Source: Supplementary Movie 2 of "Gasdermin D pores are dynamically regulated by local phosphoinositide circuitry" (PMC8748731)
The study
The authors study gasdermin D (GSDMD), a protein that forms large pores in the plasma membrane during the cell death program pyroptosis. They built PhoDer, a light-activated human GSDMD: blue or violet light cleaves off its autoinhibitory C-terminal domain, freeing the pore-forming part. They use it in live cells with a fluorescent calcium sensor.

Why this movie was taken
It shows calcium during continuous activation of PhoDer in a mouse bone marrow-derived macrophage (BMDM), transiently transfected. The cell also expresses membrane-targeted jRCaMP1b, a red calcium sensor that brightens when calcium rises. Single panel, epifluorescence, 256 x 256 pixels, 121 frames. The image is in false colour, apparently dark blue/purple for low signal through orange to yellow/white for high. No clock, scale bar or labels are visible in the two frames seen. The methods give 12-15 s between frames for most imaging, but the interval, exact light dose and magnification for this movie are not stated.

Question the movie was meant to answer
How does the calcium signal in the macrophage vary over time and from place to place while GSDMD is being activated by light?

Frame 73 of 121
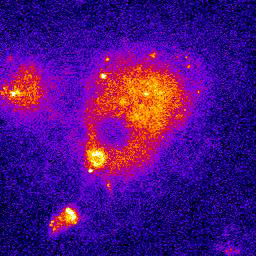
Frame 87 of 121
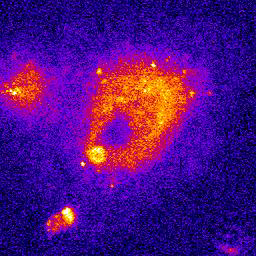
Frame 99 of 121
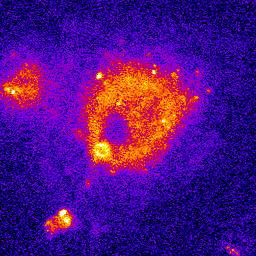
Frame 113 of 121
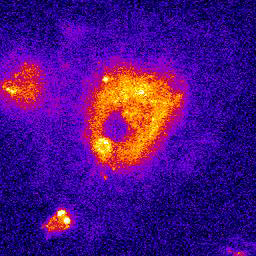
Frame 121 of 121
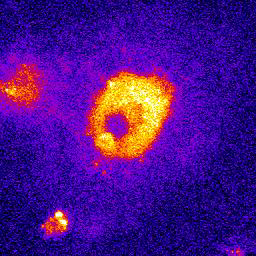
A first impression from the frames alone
Brief local jRCaMP1b flashes begin midway and appear to come closer together before the cell contracts. Seen: soft, non-travelling patches lasting one or two frames. The contact sheets show them at frames 59, 90, 97, 110, 113 and 114, and the frame-by-frame notes add 81, 105, 112 and a weak one at 121. The first gap is about 20 frames and later gaps are mostly under 10. Established: gasdermin pores admit calcium, and membrane repair can end a leak. Inference: cleaved PhoDer may build up until pore openings become frequent, so the event rate rather than the mean signal would report pore load. There are few events and they were picked by eye, so the acceleration is suggestive only.

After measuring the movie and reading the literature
Late calcium flashes real; speeding-up not established
In one macrophage whose pore-forming death protein is switched on by light, seven to nine brief local calcium flashes appear in the thin cell margin, all in the second half of the hour; the paper already marks the first as a gasdermin flare, and the claim that they come faster and faster fails in most re-counts.

The claim that the flashes speed up does not hold firmly. Of eight overlapping ways of listing the events, only two show significant crowding after the first flash, and those two rely on the faint event in the last frame. Counting each place once gives p=0.09; the automated list of seven gives p=0.11. Neither other movie shows acceleration: HeLa flares before the cell-wide rise are level in time, though that detector is noisy, and RAW flares merge into cell-wide swings.

The flashes themselves are real. In the thin sheet around this one macrophage, soft patches brighten for one or two frames and fade in place. Seven pass a strict search and nine a looser one, all between frames 59 and 121, none before. Artificial flares were recovered equally well in both halves and noise hardly changed, so the late start is not made by bleaching or masking, although faint flares and flares over the cell body would be missed. One dark event, at frame 118, appears in the looser search, probably a rebound from neighbouring flashes. Two places fire repeatedly, more than chance allows (p=0.0002), and the surroundings of the patches do not dim, which speaks against membrane simply shifting about.

The likeliest cause is gasdermin D pores opening, closing and reopening. Size, duration and reopening fit the paper's HeLa data. In HeLa the authors report that flares need external calcium and the response needs PhoDer, and that a large dye enters with them. In this macrophage the cause is inferred: there is no calcium-blind marker or control movie. Piezo1-type channels opened by traction (PMC6685976) remain possible, especially for the last four flashes, which occur as the cell shrinks; the first five come while its area is roughly steady.

The source paper already has the finding. Supplementary Fig. 1a shows this cell with an arrowhead on the first flash at 29.5 min and a trace that becomes restless after about 32 min. Figs 1, 4 and 5 show HeLa traces with variable flare onset. What is left is a flare count against time in one cell. Whether that rate reports pore load was not tested and cannot be here: it needs a light-dose series, uncleavable PhoDer and many macrophages. Searches listed no such count elsewhere.

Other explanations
1. Mechanically gated channels (Piezo1-type flickers), about 10%. For: edge location; traction-evoked local Ca2+ flickers and repeat sites are plausible (PMC6685976); the last four events (110, 112, 114, 121) fall while the cell is shrinking (area 8,050 at frame 109 to 6,124 at 121). Against: the first five events (59-105) come while area is roughly steady at about 8,700-9,800. Published calcium removal does not separate Piezo1 from GSDMD.
2. Ruffling, lamella thickening or focus, about 7%. For: the sensor is on membrane; frame 105 has a second arc-shaped patch and coincides with a debris drop at lower right. Against: patches appear and vanish in place, and surrounding rings do not dim.
3. Detection artefact, under 3% for the set as a whole: equal injection recovery and noise, fixed mask. Single weak events (105, 121) are less safe.
4. For the crowding alone: chance plus reopening of a few sites, about 75%; a true rise in opening rate, about 25%.

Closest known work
PMC8748731 (the source, opened) is the nearest: same cell, same first flare, same reading, reopening in place. What is left is only a count of flares against time in one BMDM, and that count does not establish acceleration.
PMC6685976 (opened): traction-evoked Piezo1 Ca2+ flickers; also local and transient, but another channel and cell type, no gasdermin.
PMC12501301 (opened): ALIX repair makes GSDMD pores reversible; passages read show no flare counting.
PMC13345548 (opened, preprint): sustained calcium disables ALIX repair through calpain; passages read show no flare counting.
PMC5682879 (search listing only): stages of macrophage pyroptosis.
Searches in checks listed no report of accelerating gasdermin flares.

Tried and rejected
A small-scale detector without vesicle removal finds hits in both halves (37 and 55 at z>6); many are small moving puncta, so it cannot time flares. The first attempt on the other movies failed on image format. Whole-movie HeLa counts mix flares with cell-wide swings, so they were redone for frames 1-55 with size limits. Final cell brightening as a calcium rise: mean goes from 121 to 160 between frames 97 and 121 while area falls from 9,196 to 6,124 and summed signal stays flat (836 to 794), so rounding accounts for much of it; bleaching was not corrected.

